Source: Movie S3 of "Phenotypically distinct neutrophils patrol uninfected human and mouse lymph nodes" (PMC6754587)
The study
The authors use flow cytometry, confocal imaging and intravital two-photon microscopy to ask whether neutrophils enter lymph nodes of mice that have not been infected or challenged, and what they do there.

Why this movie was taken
It is part of the cell-transfer experiments. GFP+ neutrophils were isolated from mouse bone marrow by negative magnetic selection and injected intravenously (2 million per mouse) into C57BL/6 recipients. The recipient's popliteal lymph node was imaged in the living mouse 24 hours later. GFP marks the transferred cells; in the frames, the bright cell bodies look green to yellow. The available text does not say what the red, blue and grey signals report. In the related figure, green lines are cell tracks. Z stack 80 µm; about 90 min of recording, played at 10 frames per second, with a printed clock. The first frame is a wide view (scale bar 50 µm), the last a closer, tilted 3D view in a box (scale bar 30 µm), so framing changes within the file.

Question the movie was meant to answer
Are transferred neutrophils found in the unchallenged lymph node a day after injection, and if so, where are they and how do they behave?

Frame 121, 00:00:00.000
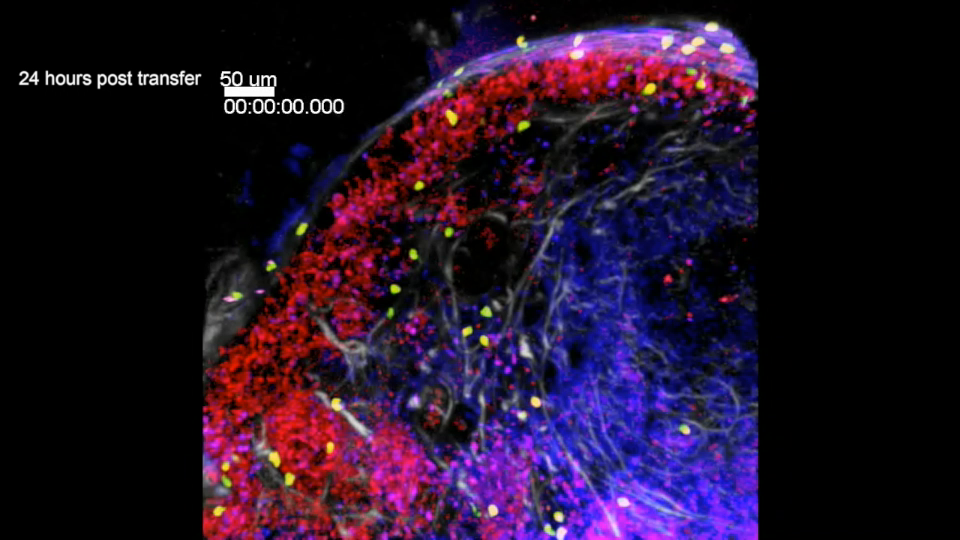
The popliteal lymph node filters lymph draining from the leg and foot. Lymph enters beneath the capsule, percolates through sinuses past lymphocytes and macrophages, and leaves through the medulla, while blood-borne cells can enter across vessel walls, classically high endothelial venules. Neutrophils are short-lived patrollers made in bone marrow, best known for flooding nodes during infection. Here the node is unchallenged, so the experiment asks whether neutrophils put into blood a day earlier reach it without an inflammatory call, and whether they then move or stay put.

About 35 GFP+ transferred neutrophils are already present. They sit along the capsule, in the LYVE-1+ lymphatic layer beneath it, deeper among collagen fibres, and, a handful of them, in the innermost zone where the blood label Qtracker is strongest. LYVE-1 marks the floor of the subcapsular sinus and the medullary sinuses but little of the sinus ceiling (PMC7162550), so many of these cells lie in or beside lymph-carrying spaces. Most are compact, about 10 µm across; a few are angular, as crawling cells can be. The spread argues against a single point of retention. But the view projects a thick stack, and Qtracker forms a haze rather than outlined vessels, so some cells could still be inside blood or lymph. The route in and motility cannot be read from one frame.

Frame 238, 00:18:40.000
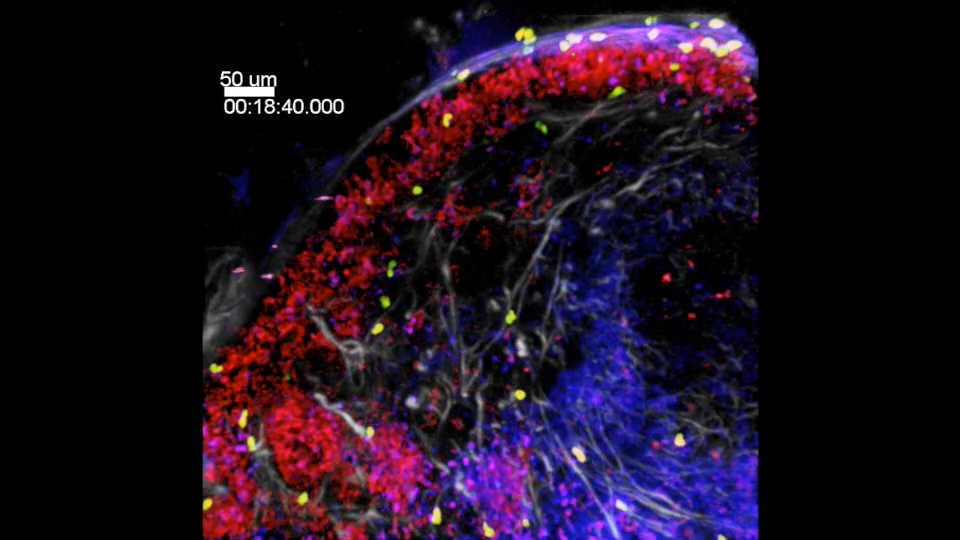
The transferred neutrophils are alive and crawling: within minutes they change position and shape while the surrounding collagen stays put to within about 2 µm, so tissue drift cannot account for it. One GFP+ neutrophil in the innermost, Qtracker-hazed zone, first clear at 6 min, curves out and then back along the fibres, covering roughly 90 µm of path by now at about 7 µm/min but ending only about 55 µm from its start. That is far too slow for free blood flow and fits amoeboid migration, probably driven by actin at the front and myosin contraction at the rear.

Others roam less. A deeper neutrophil stretches and rounds up but stays within about 20 µm, as if probing locally, and another at the inner edge of the LYVE-1+ lymphatic layer keeps to within about 10 µm from the start. Neutrophils remain numerous along the capsule, and I see no swarm converging on one site, which argues against a strong local attractant. The motion is compatible with patrolling in tissue, but crawling inside a vessel is not excluded, because the Qtracker haze does not outline vessel walls. Cells that vanish may simply have left the imaged depth.

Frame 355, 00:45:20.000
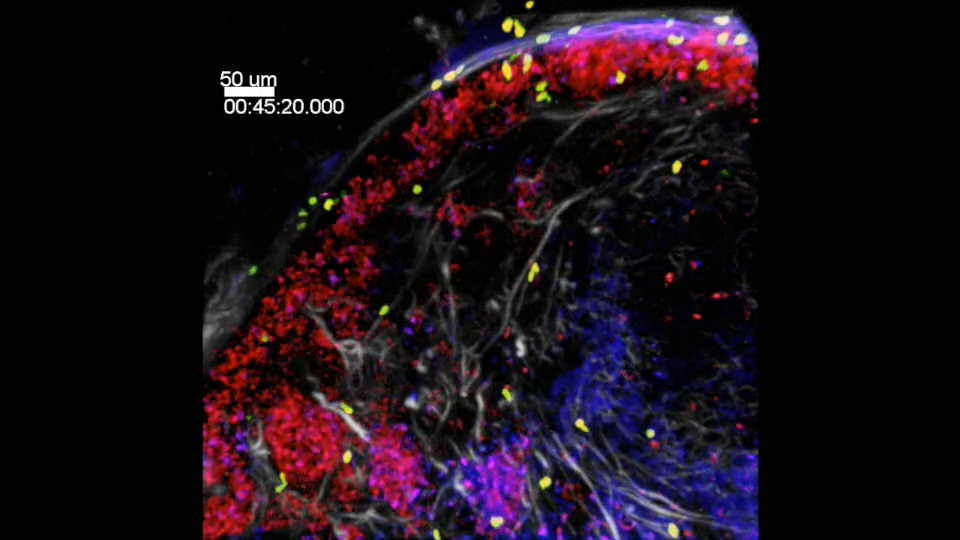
The transferred neutrophils keep redistributing, with no lasting swarm. A first GFP+ cell appears by 25 min, and four by 29 min, in the dark strip between capsular collagen and the LYVE-1+ layer, along a flank that was empty at 18 min; several remain at 45 min. That strip is where the subcapsular sinus lumen should lie, so they may have arrived in lymph or crawled in from another depth. Other neutrophils lie just outside the capsule, and some occupy the LYVE-1+ layer, but I cannot trace one crossing.

Deeper cells differ. One near the collagen fibres lengthens and rounds up but stays within about 15 µm, suggesting adhesion or local probing. In the innermost, Qtracker-hazed zone a neutrophil moves back and forth over about 30 µm, more like local patrol than chemotaxis.

Twice, near 22:40 and 28:00, a beaded GFP row about 40 µm long appears beside the same dark gap and is gone in the next 40 s volume. If one cell was caught at successive depths, it moved at 60 µm/min or more, about ten times the crawling speed, as flow would carry it. The gap holds neither clear Qtracker nor LYVE-1 signal, so a vessel there is a guess. Thus crawling patrol and flow-borne traffic may coexist.

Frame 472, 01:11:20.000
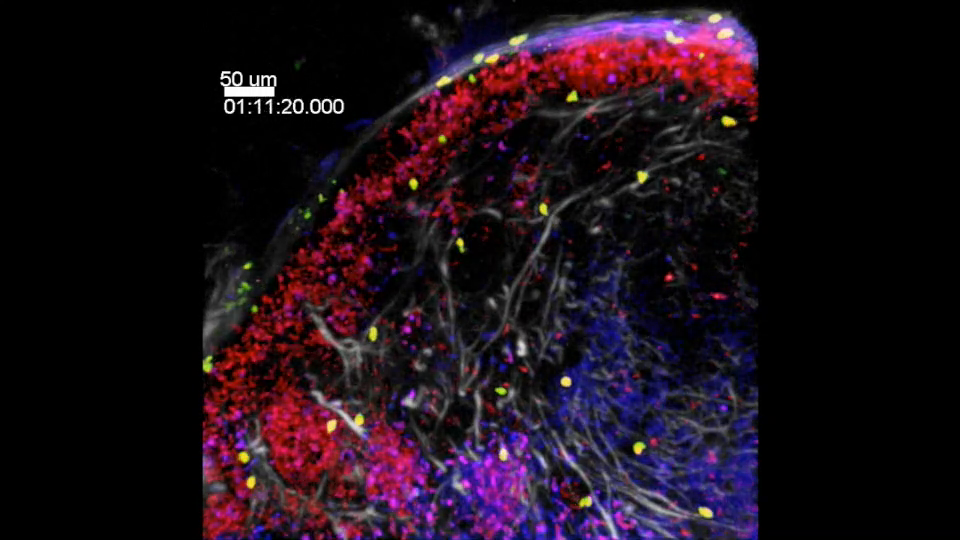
The transferred neutrophils now show two sustained behaviours: some hold one site, while others keep crawling. The deep neutrophil noted earlier beside the collagen fibres stays within about 10 µm for all 26 min, still reshaping, which fits adhesion or local probing better than death. Another GFP+ cell at the edge of the Qtracker-hazed innermost zone holds within about 5 µm from 62 to 71 min, mostly rounded. The back-and-forth cell farther in still seems confined to about 30 µm. By contrast, between 62 and 72 min one neutrophil travels about 75 µm beside a long collagen fibre, near 8 µm/min, so fibres may offer a path, though a vessel could run alongside.

At 61 min nearly every neutrophil jumps at once although the collagen stays in register, so the recording probably paused. The cell outside the capsule is lost across that gap, and its departure cannot be timed. Afterwards fewer neutrophils occupy the LYVE-1+ layer, while small, dim GFP+ profiles persist along the flank. This suggests redistribution rather than a swarm, but slight depth drift may hide or reveal some cells.

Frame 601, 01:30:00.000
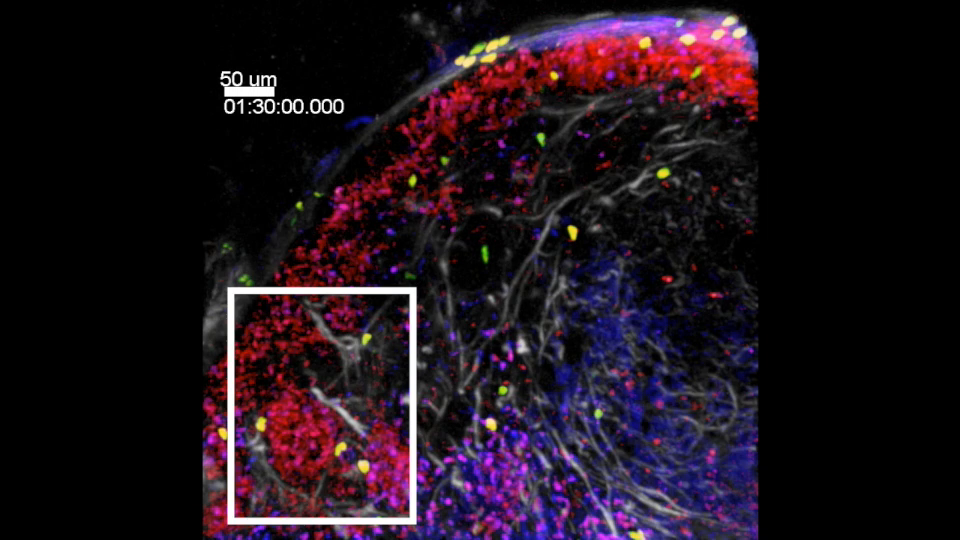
The transferred neutrophils now pack together on the capsule. GFP+ cells strung over about 100 µm of it at 74 min close into a group of about six within 50 µm by 88–90 min; one of them crawls roughly 35 µm along the capsule to join between 73 and 80 min. A few cells also sit just outside the capsule from 74 to 88 min. This is a modest convergence, but neutrophils elsewhere do not turn toward it, so a strong attractant is unlikely; shared adhesion, or confinement in a sinus beneath the capsule, could hold them.

Deeper, neutrophils alternate movement and arrest. Two at the edge of a rounded LYVE-1+ profile, probably a lymphatic sinus, shift about 30–40 µm between 77 and 82 min, then stay within 15–20 µm while bending and rounding. The cell beside the branching fibres keeps its site, and another at the inner edge of the LYVE-1+ layer has stayed within about 15 µm for the whole 90 min, so some arrests are long.

Near 77 min a third brief beaded GFP row appears at the dark gap noted earlier, so that site may carry repeated fast traffic. The neutrophils at and inside the Qtracker-hazed zone dwindle together between 79 and 82 min as the fibre texture changes, so depth drift may explain their loss. Recording ends at 90 min.

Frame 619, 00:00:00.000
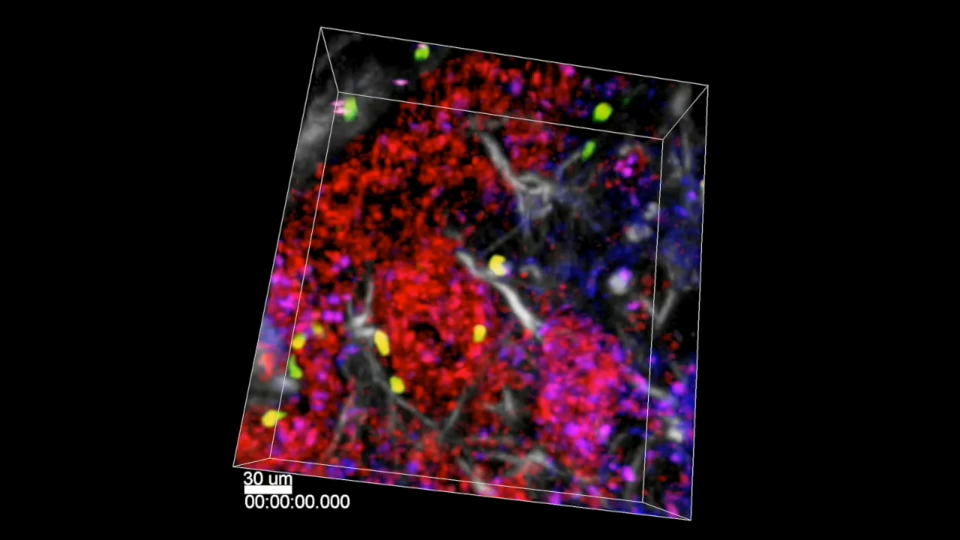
The clock has restarted, so this closer, tilted view shows the boxed region at the beginning of the recording rather than a later response. The transferred neutrophils already occupied this niche at time zero. Two GFP+ cells sit where branching collagen fibres meet the edge of the rounded LYVE-1+ profile, another lies just inside its opposite border, and one lies against a thick collagen bundle. Several more gather in the neighbouring tissue, and two lie near the capsule.

At 90 min the same fibres and profile are recognisable, but the neutrophils around them are arranged differently, so the border is probably used repeatedly by moving or exchanging cells. None is seen deep inside the profile. LYVE-1 makes this about 70 µm structure lymphatic rather than a follicle or medullary cord: probably a sinus cut across, with the small dark centre perhaps its lumen, although its punctate texture could include LYVE-1+ macrophages. The neutrophils would then be lining up outside a lymph space, in the collagen-rich tissue beside it. Qtracker outlines no blood vessel here, so a small one alongside cannot be excluded.

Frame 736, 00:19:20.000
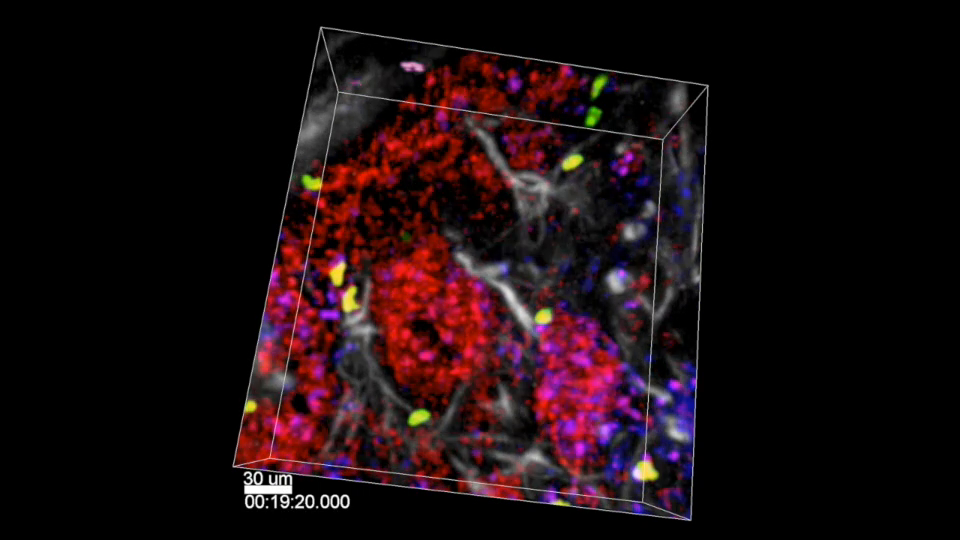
The transferred neutrophils use the border of the rounded LYVE-1+ profile as a shared crawling route. In the first 6 min, two elongated GFP+ cells slide the same way along its fibre-lined edge, covering about 40 and 27 µm (4–6 µm/min), while collagen and profile stay in place. One then lingers near the lower fibre junction, within about 15–20 µm from 10 to 19 min. Other neutrophils occupy the stretch left behind by 10 min, and by 19 min two lie beside the branching fibres, so turnover, not just retention, keeps the border populated.

On the opposite side, the cell that began just inside the border leaves into the gap within 2–3 min, and a neutrophil reaches the end of the thick collagen bundle by 10 min and largely stays there, reshaping. One GFP+ cell does overlie the profile, roughly 10–15 µm inside its edge, from about 8 to 11 min; it then fades, so it passed above or below the profile, or entered its wall briefly. None crosses to the far side. Fibres outside the lymphatic wall may provide traction, or the wall itself may act as a barrier. The two cells near the capsule have left view by 14 min; their destination is unclear.

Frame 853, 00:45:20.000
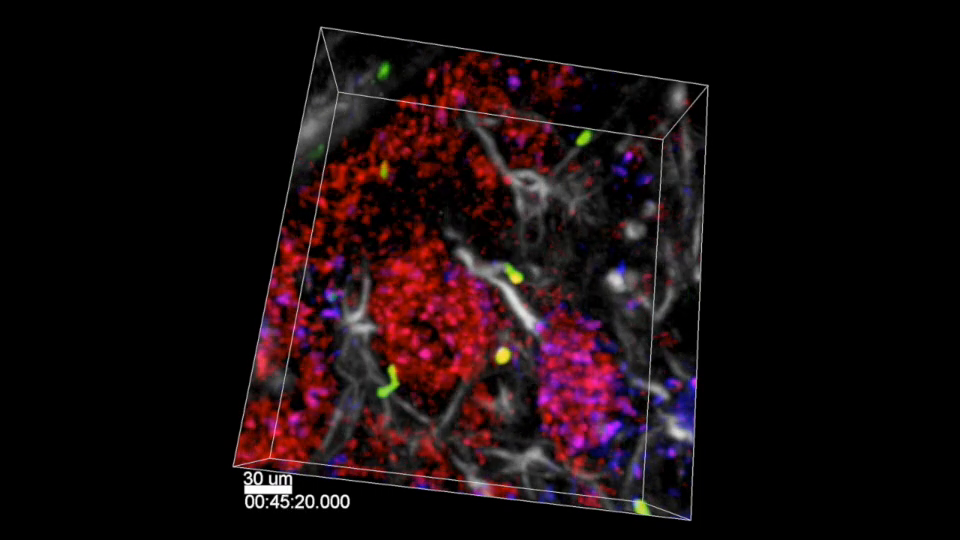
The neutrophils at the border of the LYVE-1+ profile alternate pauses with runs, and the runs still follow its edge. One GFP+ cell lingers at the profile's lower end until 28 min, then probably rounds the edge for about 70 µm by 37–38 min (roughly 7 µm/min) and stops. Another leaves the branching-fibre junction, moving about 35 µm along the border between 28 and 32 min. It, or a cell replacing it, then shifts back and forth while stretching to 20–25 µm and bending, as amoeboid cells do when extending competing fronts.

The neutrophil at the end of the thick collagen bundle keeps to within about 15 µm until 35 min, reshaping, and then works back along the bundle's outer side. A dimmer cell creeps about 40 µm toward the capsule, whereas one by the upper fibres stays within about 15 µm. These differing directions argue against one dominant attractant. The fibre junction stays empty after 32 min, so its supply of cells is intermittent.

None is seen crossing the profile's interior. Since LYVE-1 marks it as lymphatic, these runs are best read as crawling in the collagen-rich tissue outside a sinus, though a projected stack cannot prove which side of the wall a cell is on.

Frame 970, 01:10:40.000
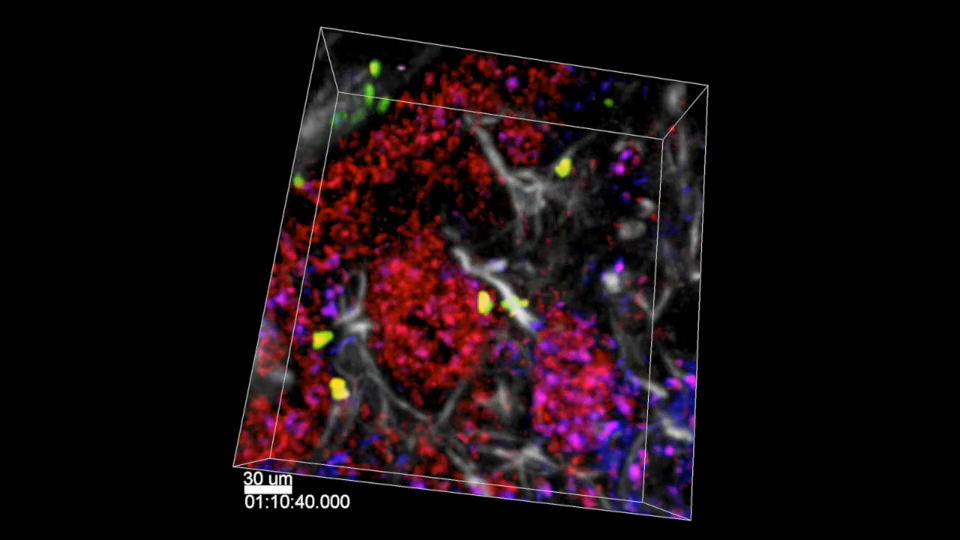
The transferred neutrophils now reach the gap between the LYVE-1+ profile and the thick collagen bundle from opposite ends. One GFP+ cell, visible above the bundle's tip from 56 min, first runs about 45 µm away over the top of the profile, then turns back at about 61 min. It hooks around the tip and probably runs down into the gap, covering about 65 µm by 67 min, near 12 µm/min. A reversal that sharp speaks against a steady gradient. All cells jump at 61 min, probably a recording pause, so the turn itself was not captured.

A second neutrophil paces about 35 µm along the profile's lower edge and back, then moves up. The two lie in contact at 67–69 min, yet by 71 min one remains at the profile's border while the other straddles the collagen bundle about 20 µm away, leaving across it. Swarming neutrophils elsewhere recruit one another through leukotriene B4 (PMC7372224); this brief meeting suggests only a shared path.

Across the profile, one cell probably passes the fibre junction at 49 min and leaves outward. The cell by the upper fibres creeps along them at about 1 µm/min, so it is slow rather than arrested. More neutrophils gather at the capsule from 62 min, and none visibly crosses the profile's interior.

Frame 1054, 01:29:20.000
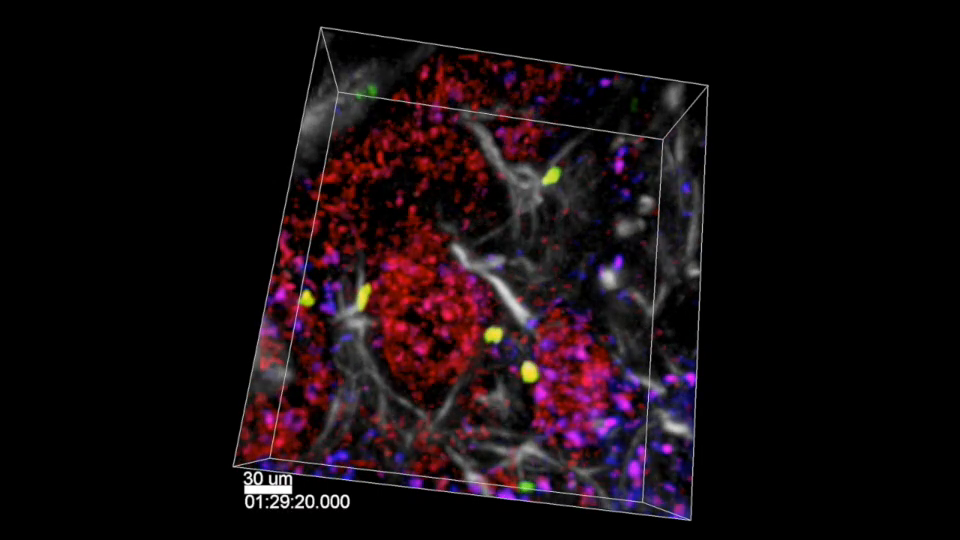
The transferred neutrophils keep shuttling between collagen fibres and LYVE-1+ borders until the recording ends. One GFP+ cell beside the branching-fibre junction loops around it at roughly 5–7 µm/min and by 86 min lies stretched along the branch facing the rounded LYVE-1+ profile. Another lengthens to over 20 µm along the lower fibres, then is lost after 78 min, perhaps to another depth.

Across the profile, two neutrophils flank the thick collagen bundle at 77 min, one in the gap and one outside. By 81 min a pair, probably the same cells, lies below the bundle's lower end between two LYVE-1+ profiles, the outer cell having come back over the bundle. Both slow to local probing over about 15–20 µm. Shared slowing without merging again argues against a swarm. The corridor itself is poor in LYVE-1, so it is more likely tissue between two lymphatic sinuses, such as a medullary cord, than a sinus lumen.

The capsular cells in this view dim and thin by 81 min, but the whole tissue shifts by 2–3 µm at about that time, so they may have left the imaged depth rather than dispersed. Still no neutrophil visibly crosses the profile: a day after transfer, these cells mainly work the borders, some pausing for long periods.

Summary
A lymph node filters lymph through sinuses and exchanges cells with blood and lymph. Here, GFP+ neutrophils given intravenously a day earlier are present from time zero: along the capsule, in the LYVE-1+ lymphatic layer beneath it, among deeper collagen fibres and in the Qtracker-hazed innermost zone. Over 90 min they alternate crawling with arrest while the collagen holds its place. Typical crawling is about 5–6 µm/min, with runs near 7–12 µm/min, consistent with amoeboid migration. Others probe within 10–15 µm for tens of minutes, one for the whole recording.

The close-up replays one region from the same 90 min. Neutrophils slide along the outside of a rounded LYVE-1+ profile, probably a lymphatic sinus, from 0–6 min, and one rounds its edge between 28 and 38 min. Two meet in the gap beside a thick collagen bundle at 67 min, then separate. On the capsule, a string of cells closes into a group of about six by 90 min, but no large swarm appears. The cells therefore seem to patrol local paths without one dominant attractant. A probable recording pause at 61 min and slight drift near 80 min limit what can be said of cells that vanish.

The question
The movie answers much of it. Transferred neutrophils are clearly found in the imaged node at 24 h: the wide 00:00 frame shows about 35 before any recorded response. They lie at the capsule, in the LYVE-1+ layer and deeper among collagen, with a handful in the innermost zone. The wide 45:20 frame shows redistribution. The close-up at 00:00, 45:20 and 01:29:20 shows changing positions and elongated shapes around a LYVE-1+ border, and the intervening frames show crawling and pausing.

Their exact compartment is only partly resolved. LYVE-1 places many beside lymphatic spaces, but the stack is projected and Qtracker gives a haze rather than vessel outlines, so tissue, sinus and intravascular cells cannot all be separated. Entry is never seen, and surgical preparation could have influenced behaviour.

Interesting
1. Neutrophils follow the rounded LYVE-1+ profile's border and avoid its core: they were found about 45 times more densely in the 10 µm band around it than in its centre, where one cell appears for about 2 min. The lymphatic wall may be a barrier, or fibres outside it a track. I am confident of the pattern in this one region, though the same cells are counted repeatedly, and not of its cause. Neutrophils delivered by lymph instead stay in subcapsular and medullary sinuses (PMC8231499), so comparing intravenous and intralymphatic transfer in one node, tracked in 3D, would test whether the route sets the side of the wall.

2. Neutrophils meet and pause, and a few pack on the capsule, without building a swarm. Recruiting signals may stay below threshold at rest. Neutrophils in the node medulla can swarm to laser injury (PMC8231499), so inability is unlikely. Injury beside such a resting group, with and without leukotriene B4 receptor blockade, would test the threshold.

3. Three times, near 23, 28 and 77 min, a beaded GFP row about 40 µm long lasts one 40 s volume beside the same dark gap. One cell moving at 60 µm/min or more would fit flow in an unlabelled vessel, but several cells could look alike; my confidence is low. Fast single-plane imaging there with a fresh blood label and a lymph tracer would decide.

